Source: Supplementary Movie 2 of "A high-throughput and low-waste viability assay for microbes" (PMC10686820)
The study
The authors develop a way to count viable microbes from colonies embedded in a pipette tip, use it to screen a compound library on Escherichia coli, and follow up one compound, diphenyleneiodonium (DPI), known in eukaryotes as an NADPH oxidase inhibitor.

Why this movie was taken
It is part of the follow-up on what DPI does to the bacteria. Live E. coli (strain not given for this movie; BW25113 is the paper's default) were grown for 2 h after dilution to leave lag phase, then placed under an agarose pad of minimal medium (PMM) containing CellROX, a fluorescent dye that reports reactive oxygen species (shown in green). DPI was added on top of the pad at the start of the video; the drug diffuses through within minutes. Three panels, left to right: DPI 30, 0.3 and 0 µg/mL. 40x air objective. The clock (hh:mm, upper left) runs from 00:00 to 06:00. Scale bar 10 µm.

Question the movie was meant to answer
Do CellROX signal, cell shape and growth differ between DPI concentrations over time, and if so how?

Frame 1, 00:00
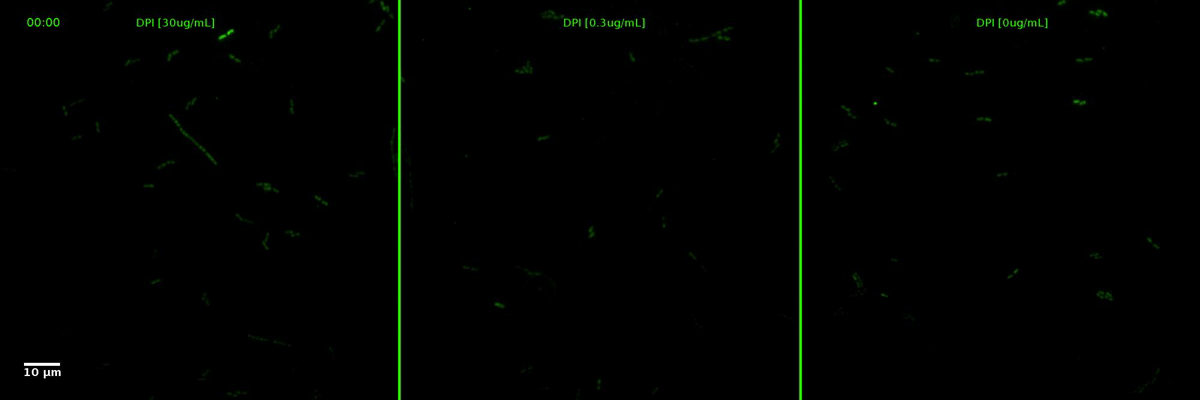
These are live *E. coli*, each running its own respiratory chain. Flavoproteins and quinones pass electrons from NADH toward oxygen, and some electrons leak, making superoxide and hydrogen peroxide that dismutases, catalases and peroxidases normally keep low. CellROX fluoresces once oxidised; in *E. coli* and mycobacteria the green dye reported superoxide but not hydroxyl radicals made from peroxide (PMC5359317). Its signal therefore reflects mainly superoxide made minus superoxide removed, though dye uptake and efflux also affect it. DPI is known to react with reduced flavins and disable flavoenzymes, and in *Mycobacterium smegmatis* it lowered superoxide (PMC5276846). Here electron leak could fall or rise; the dose series tests which, and whether growth follows.

At time zero the drug has barely had time to cross the pad, so this is the baseline. Most cells in all three panels are dimly labelled short rods, alone or end to end in pairs, as expected of a population dividing after lag. In the untreated close-up, the signal forms paired lobes along the rods, probably sister cells or segregated nucleoids, since the oxidised dye binds DNA. Cells already vary: a few are much brighter, and in the 30 µg/mL panel a beaded thread nearly 20 µm long is either a filament or a chain of unseparated cells. Those differences predate any likely DPI effect and should not be credited to it later.

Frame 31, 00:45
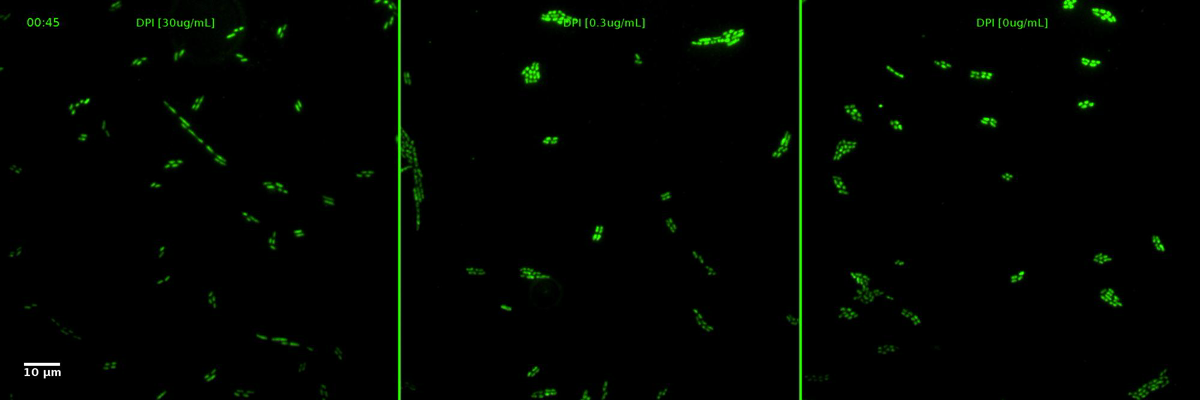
CellROX is being oxidised in all three populations, and because untreated cells brighten too, this shared rise cannot be credited to DPI. It probably combines dye entry, ordinary respiratory ROS and illumination-driven oxidation, with oxidised dye accumulating on DNA.

At 30 µg/mL the bacteria grow for about 20 minutes and then stop. The long thread stretches from nearly 20 to about 26 µm by 00:18, then its segments slip alongside one another, so it is a chain of short cells rather than one filament. Several end-to-end pairs also fold into packets. Labelled area rises only about 20% and then stays flat, a delay that fits drug crossing the pad and flavoenzymes failing, which probably cuts the energy supply. Signal rises faster here than at the other doses, peaks at about 00:35, and has dropped some 15% by 00:45. An early electron leak that fades would fit, but so would altered dye uptake or retention. In many arrested rods the separate lobes merge into one even band, as if nucleoids or dye had spread.

At 0.3 and 0 µg/mL the cells keep growing and brightening: pairs slide into four-lobed packets, and labelled area nearly doubles by 00:45 at both doses. So 0.3 µg/mL causes no early growth defect.

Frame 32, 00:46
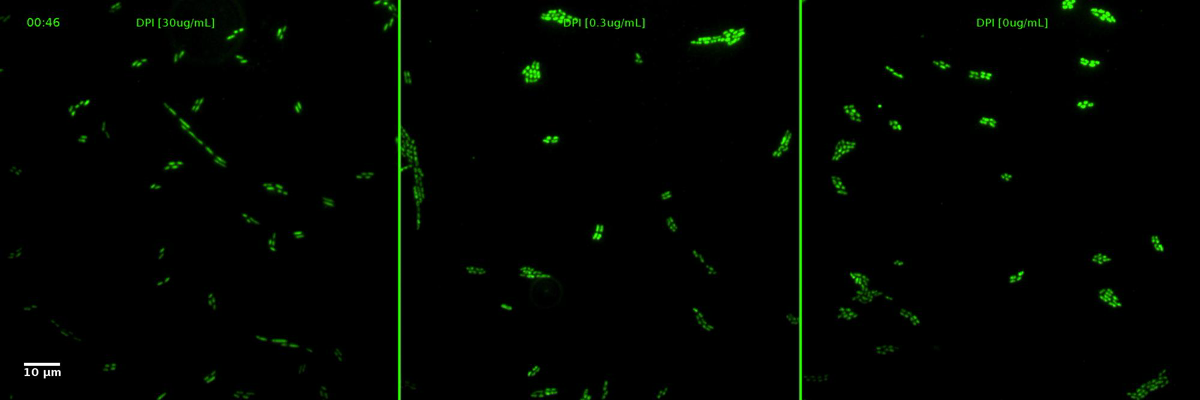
The bacteria keep their arrangement at every dose over this minute, but their CellROX signals are moving apart. At 30 µg/mL cells dim by about 4%, while at 0.3 and 0 µg/mL they brighten by 3 to 5%. Each step is small, but it continues the trend of the preceding minutes and runs opposite ways in panels imaged together. Arrested cells are therefore losing oxidised dye, or bleaching it, faster than they make it, whereas growing cells still accumulate it. Growth itself is too slow to see: labelled area doubles in roughly 40 to 45 minutes, so a rod would lengthen by only 2 or 3%. No cell suddenly lights up or loses its signal, so there is no sign of abrupt oxidation or lysis at any dose.

The 0.3 µg/mL close-up does show that dose alone does not set the CellROX signal. The compact cluster and the four-lobed packets are bright, while the larger, elongated microcolony is dimmer, with separate spots along its cells. Dye shared among more cells, different rates of superoxide production or removal, or a slightly different focal plane could explain this, though crowding alone cannot, since the compact cluster is also crowded. Dose comparisons therefore need many cells.

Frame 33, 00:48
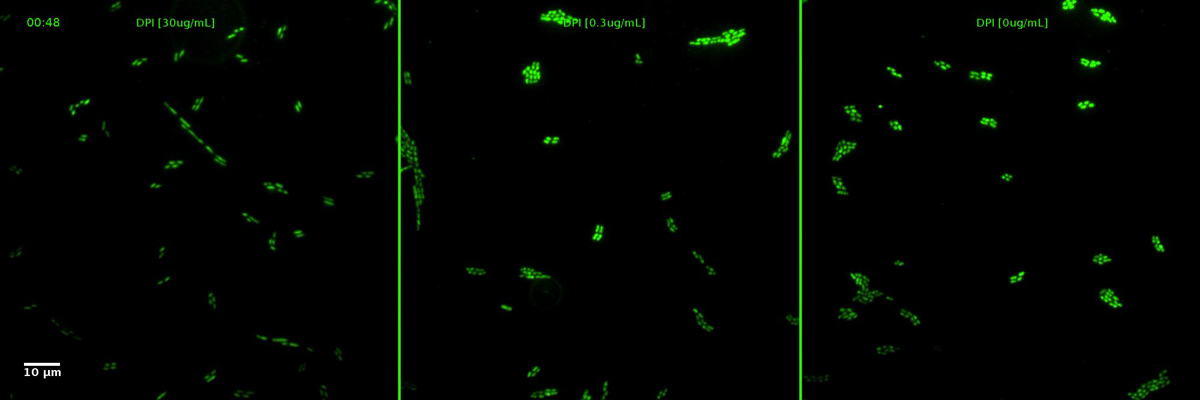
The bacteria at 30 µg/mL go on losing CellROX signal while the others gain it. Since 00:45 the typical arrested cell has dimmed by about 9%, almost all of them together, and the typical growing cell has brightened by about 7% at both 0.3 and 0 µg/mL. A loss shared by nearly every cell points to a common process, such as falling electron leak, dye efflux or bleaching without replacement, rather than to individual deaths. Packets and clusters keep their arrangement, and no new cell appears, because two minutes is only a few percent of a doubling.

In the 0.3 µg/mL close-up, some side-by-side rods in the small packets now look faintly two-lobed where they looked more continuous before. If the oxidised dye is sitting on DNA, this could be sister nucleoids moving apart before division, which would fit cells still cycling at this dose. A slight focus change would look the same, so it counts as an event only if the gaps persist and deepen.

The 30 µg/mL cells remain mostly separate short rods, pairs and small packets, dimmer than many of the packets at the lower doses. Their signal neither surges nor abruptly vanishes, so there is still no sign of a late oxidative burst or of lysis.

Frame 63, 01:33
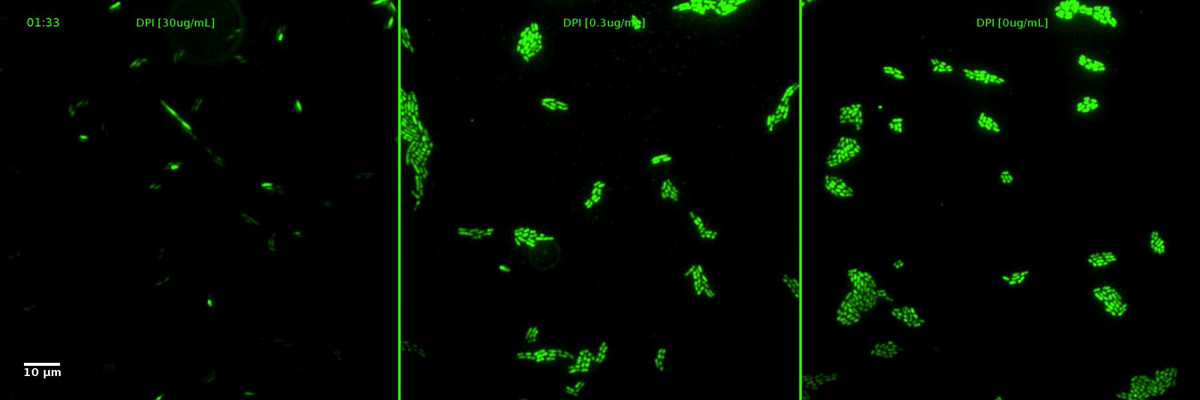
At 30 µg/mL the bacteria split into two states. Most fade steadily until about 01:18 without growing, then about a quarter brighten sharply by 01:33 while their neighbours stay dim. Only one part of the long chain lights up, fairly continuously, as expected if its cells have already separated into independent compartments. Fading fits reduced electron leak, dye loss or bleaching. The sudden rise could be a real oxidative burst as defences fail, but loss of membrane potential, stalled efflux or a leaky envelope would also let dye flood in and bind DNA.

At 0.3 µg/mL the cells keep growing and brightening: the lobes of one four-lobed packet lengthen into rods that buckle past each other, so they were probably whole cells rather than nucleoids. Untreated cells also brighten, and bright and dim groups grow alike: the bright packets roughly double or more in area between 00:45 and 01:33. The large dim microcolony gains extra area by fusing with its neighbours. A strong CellROX signal therefore does not hold back growth here, and how many cells a group started with probably explains most of the difference in size.

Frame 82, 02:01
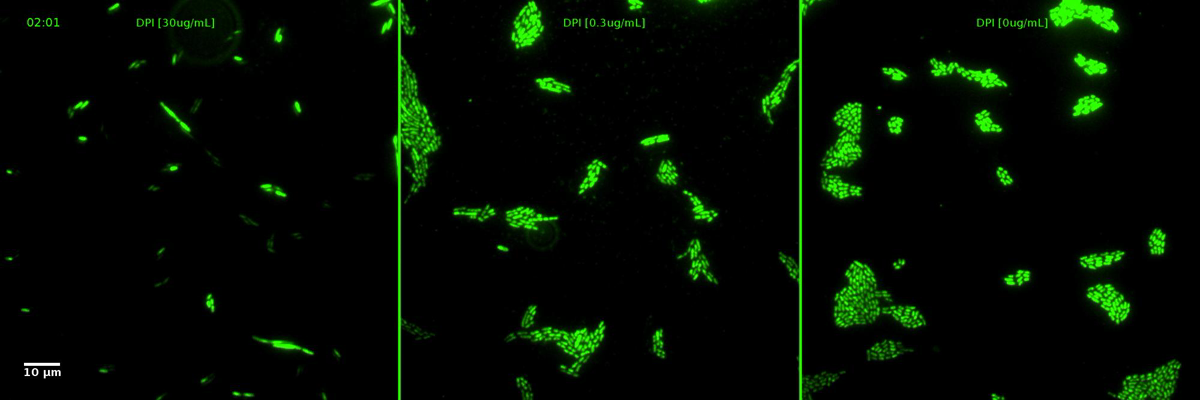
At 30 µg/mL, the bacteria are crossing into the bright CellROX state one at a time, without growing. An upper-left pair brightens from about 01:37. Previously faint cells follow at the edge, and a second, nearly invisible filament appears around 01:42 and is intense by 02:01. Cells that light up stay lit while others remain dim, so drug arrival or illumination alone cannot explain it; each cell probably reaches its own failure threshold. Persistence does not prove ongoing ROS production, since oxidised dye held on DNA would outlast a brief burst, and lost membrane integrity or stalled efflux remains possible. The first filament's faint end stays dark, strengthening the case for separate compartments.

At 0.3 µg/mL, rods lengthen and add cells, and chains thicken into continuous clusters. Untreated microcolonies also expand, with neighbours merging. Both remain bright while growing, so a strong CellROX signal alone does not mean arrest; what distinguishes 30 µg/mL is late, patchy brightening without growth.

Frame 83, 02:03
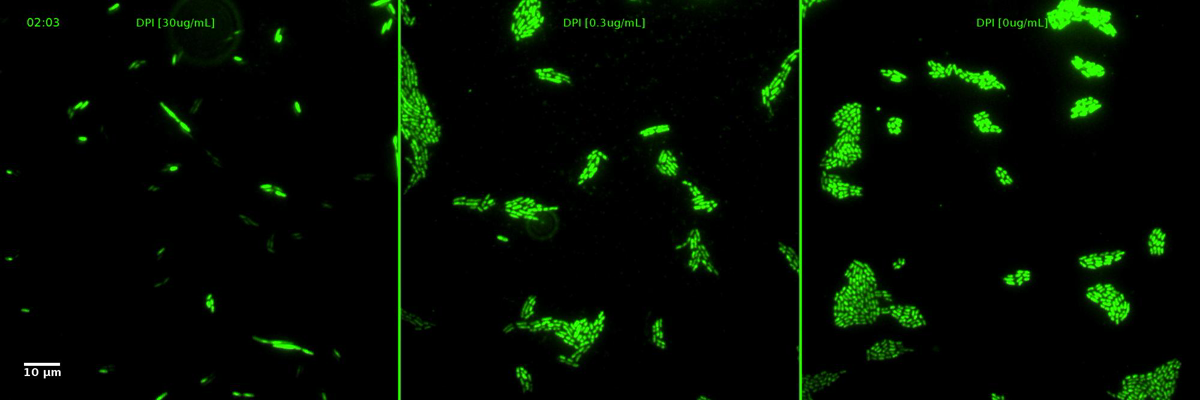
The bacteria did not visibly grow, divide or change CellROX state at any dose over these two minutes. The 0.3 µg/mL microcolonies all shift together with their internal arrangement intact, so this is stage drift, not motility or cells pushing one another. At 30 µg/mL the bright cells stay bright and the faint ones stay faint, so no further cell crosses over in this interval.

The close-up does show how unevenly cells have grown at 0.3 µg/mL. One bright, short, two-lobed rod or pair remains alone beside a cluster of a few dozen cells. It may be stalled, slow to leave lag or damaged. Small bright groups also persist among large untreated microcolonies, so this unevenness need not come from DPI. Within the largest 0.3 µg/mL cluster, central cells are brighter than those at the chain's tip, perhaps because growth dilutes the dye unevenly, though overlapping glow from packed neighbours would also brighten the centre.

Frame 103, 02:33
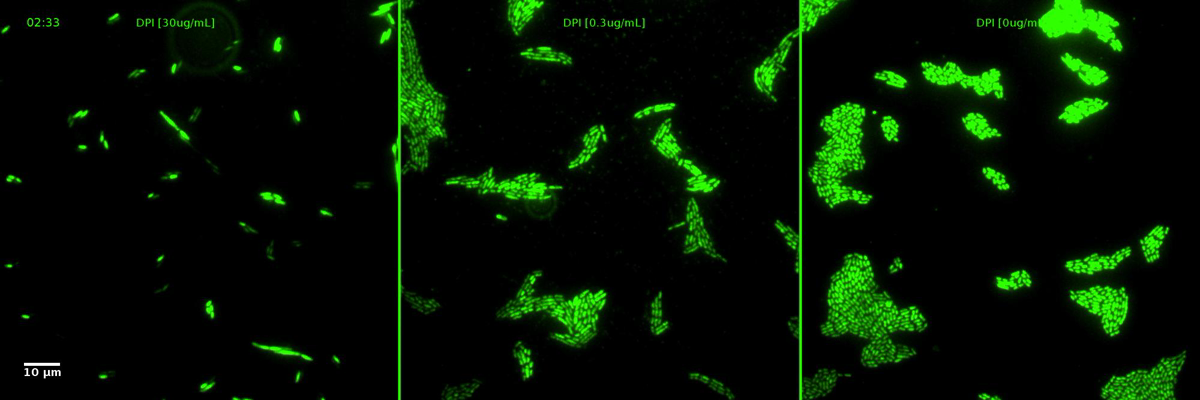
At 30 µg/mL, more bacteria cross into the bright CellROX state individually. Faint or undetectable cells, including one near the upper-left pair and one in the right half, become bright from about 02:13 and stay lit without lengthening, while some neighbours remain dim. This supports cell-by-cell failure, but still cannot separate an oxidative burst from dye flooding in.

At 0.3 µg/mL, growth continues: side groups fuse with larger clusters, and one rod projecting from the triangular cluster lengthens. Many rods now look longer and slimmer than untreated cells, aligning into tapered, jagged groups, whereas untreated microcolonies pack short cells into fuller patches and merge. Mild DPI stress may delay division relative to elongation, though starting arrangement and uneven focus could contribute. The large edge cluster also dims slightly, perhaps because growth dilutes the oxidised dye.

The isolated bright rod or pair at 0.3 µg/mL has not grown over this half hour, strengthening the case that it is stalled.

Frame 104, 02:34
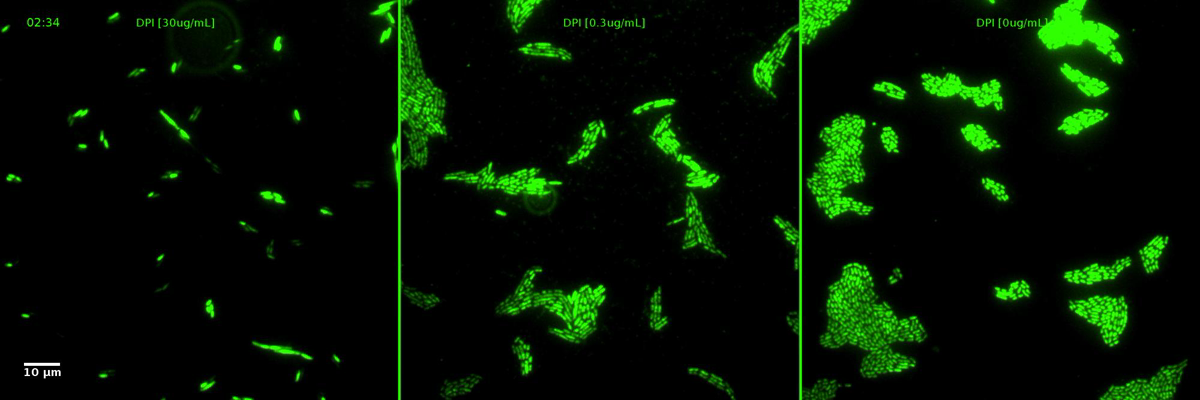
The bacteria did not visibly grow, divide or change CellROX state at any dose in this minute. The untreated microcolonies all shift together with their cells in the same arrangement, so this is stage drift, not motility or growth pressure. At 30 µg/mL no further cell crosses into the bright state.

The close-up does clarify untreated growth. Even the smallest bright group in it is now a packet of roughly 15 to 20 short, separate rods, and its neighbour holds a few dozen. The smallest began as a single end-to-end pair, so it has been through about three doublings in two and a half hours, one every 45 minutes or so, much like the larger packets around it. Group size here therefore mostly records how many cells each group started from, not how oxidised they are. Their short rods also suggest that division keeps pace with elongation, the baseline against which the longer 0.3 µg/mL cells should be judged.

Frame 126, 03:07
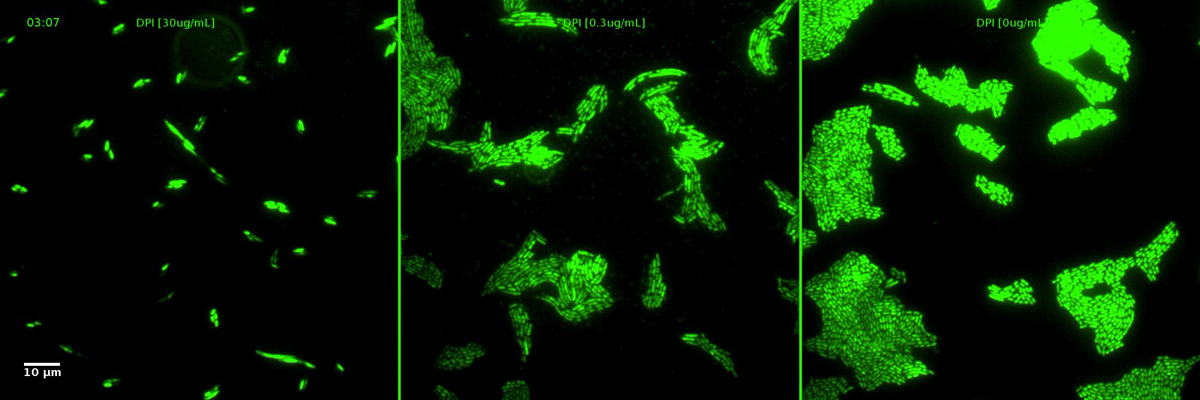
At 30 µg/mL, the bacteria keep failing one compartment at a time. The first filament's dark end brightens from about 02:45, over an hour after its other part, as expected if septa or separate cells isolated the two. Several near-invisible cells also light up, including some at the lower left, and none visibly grows. The long delay argues against a single drug-triggered burst, but not against late dye entry.

At 0.3 µg/mL, growth pressure joins clusters and bends the long aligned rods into arched, fanning rows. The rod projecting from the triangular cluster lengthens into a thin, jointed chain, so its cells probably divide but stay end to end. The isolated bright rod remains stalled.

Untreated microcolonies expand by about 70 to 85% in this half hour, which still fits a doubling time of 40 to 45 minutes. Two pairs merge, enclosing cell-free gaps, while their cells remain short. The large lower-left colony dims as it spreads, consistent with oxidised dye being diluted by growth, though focus may contribute.

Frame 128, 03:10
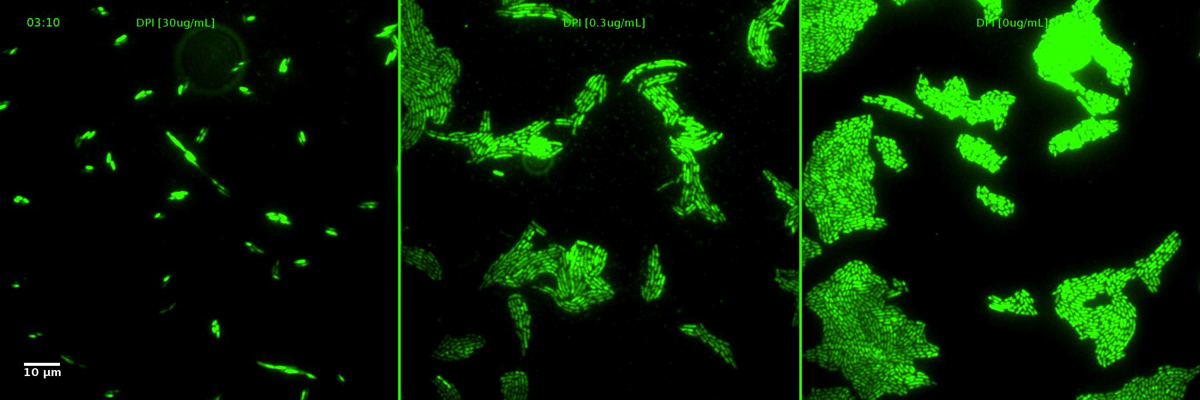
The bacteria show no resolvable growth, division or change of CellROX state at any dose over these three minutes. All the untreated microcolonies shift together with their cells in the same arrangement, so this is stage drift. At 30 µg/mL no further cell brightens, and the faint cells at the lower left remain faint.

The untreated close-up does show that CellROX signal tends to be shared within a microcolony: packed sisters look similar, while whole groups differ, and the brightest colony near the top saturates. Sisters may inherit similar dye loads or redox states, or share local conditions, though glow from packed or overlapping cells would exaggerate the likeness. At 30 µg/mL, by contrast, even close neighbours can differ sharply.

The smallest bright untreated packet now holds roughly 30 short rods, up from my estimate of 15 to 20 at 02:34. The counts are approximate, but they strengthen the case that its strong signal is not holding back growth.

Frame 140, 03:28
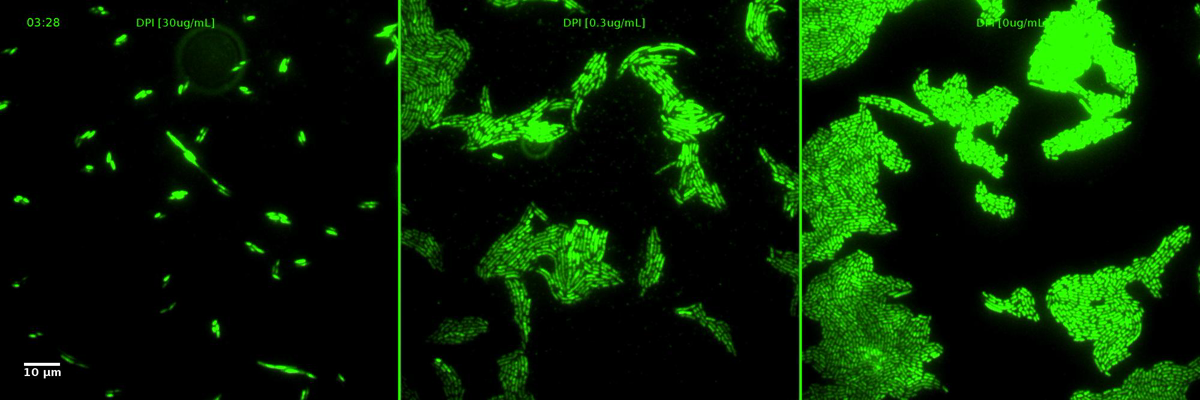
Untreated bacteria are now growing into one another. By 03:28 the large left-hand microcolony has absorbed the small packet beside it, two upper packets have fused, and cells have almost filled the gap enclosed by the lower-right colony. The lower-left colony is developing brighter patches in its dim interior. Compressed cells may be buckling into a second layer there, as *E. coli* microcolonies under agarose commonly do. If so, the signal rises because cells overlap rather than because each is more oxidised, although focus could contribute.

At 0.3 µg/mL, rods lengthen and push as aligned files. The gap in the triangular cluster narrows as cells fan around it, and the file linking two upper groups bows, as expected of elongating cells held at both ends. The isolated bright rod stays stalled.

At 30 µg/mL, a few partly lit cells strengthen modestly, but none clearly grows. The slower conversion may simply mean that few dim cells remain.

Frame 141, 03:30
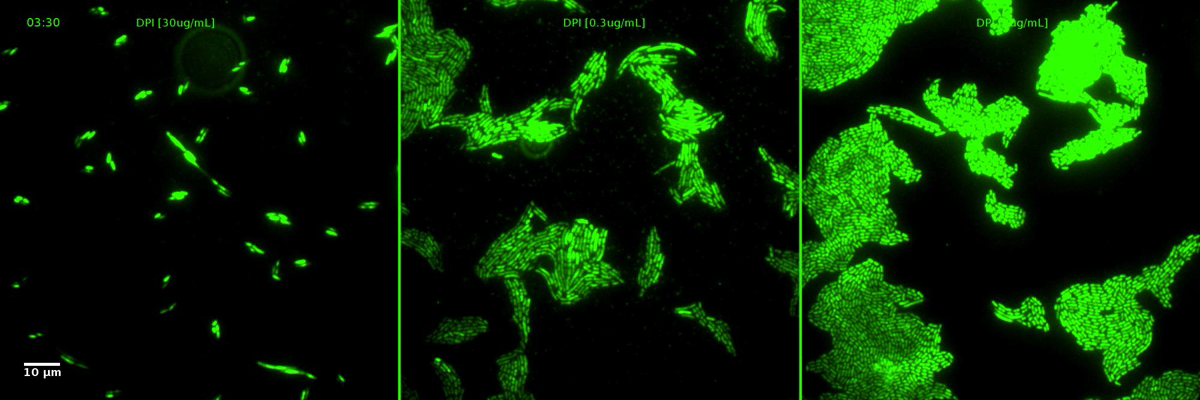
The bacteria do not visibly grow, divide or change CellROX state at any dose over these two minutes. The untreated microcolonies all shift together with their cells in the same arrangement, and another group enters at the edge, so this is stage drift, not colonies pushing apart. At 30 µg/mL no further cell brightens.

The drift does help with one question: the brighter patch inside the lower-left untreated colony moves with its cells, so uneven illumination is an unlikely cause. That leaves overlapping cells, a local focus difference or a truly higher dye load; a second layer remains probable but unproven.

The untreated close-up also qualifies my point about sisters sharing a signal. A faint rod-like form beside the gap in the brightest colony stays dim in both frames although its neighbours nearly saturate. It may be a cell holding less oxidised dye or lying out of focus, so low signal alone does not show an altered redox state.

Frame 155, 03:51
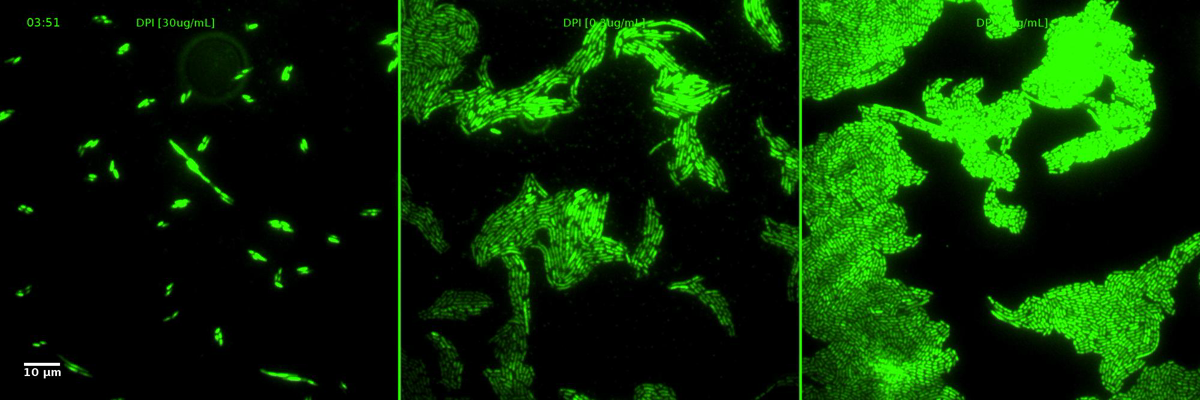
Growth and arrest now separate the doses more clearly than CellROX does. Untreated bacteria are joining into sheets: the large left-hand colony fuses with the lower-left one, the small packet beside the lower-right colony is absorbed by about 03:43, and the saturated upper colony meets its neighbour as its internal gap closes. These fast, non-motile mergers are probably elongation pushing cells into the remaining space, while their rods stay short. The brighter patch inside the lower-left colony persists and strengthens, supporting a second layer without proving it.

At 0.3 µg/mL the aligned files keep lengthening: the triangular cluster reaches its right-hand neighbour, and the upper side group closes on the arched one. A bright, short rod atop the triangular cluster tilts without obviously lengthening, probably levered round by the files beneath it. The isolated rod still does not grow, so individual stalled cells coexist with a dividing population.

At 30 µg/mL a few dim filament segments brighten slightly, but no cell clearly enlarges.

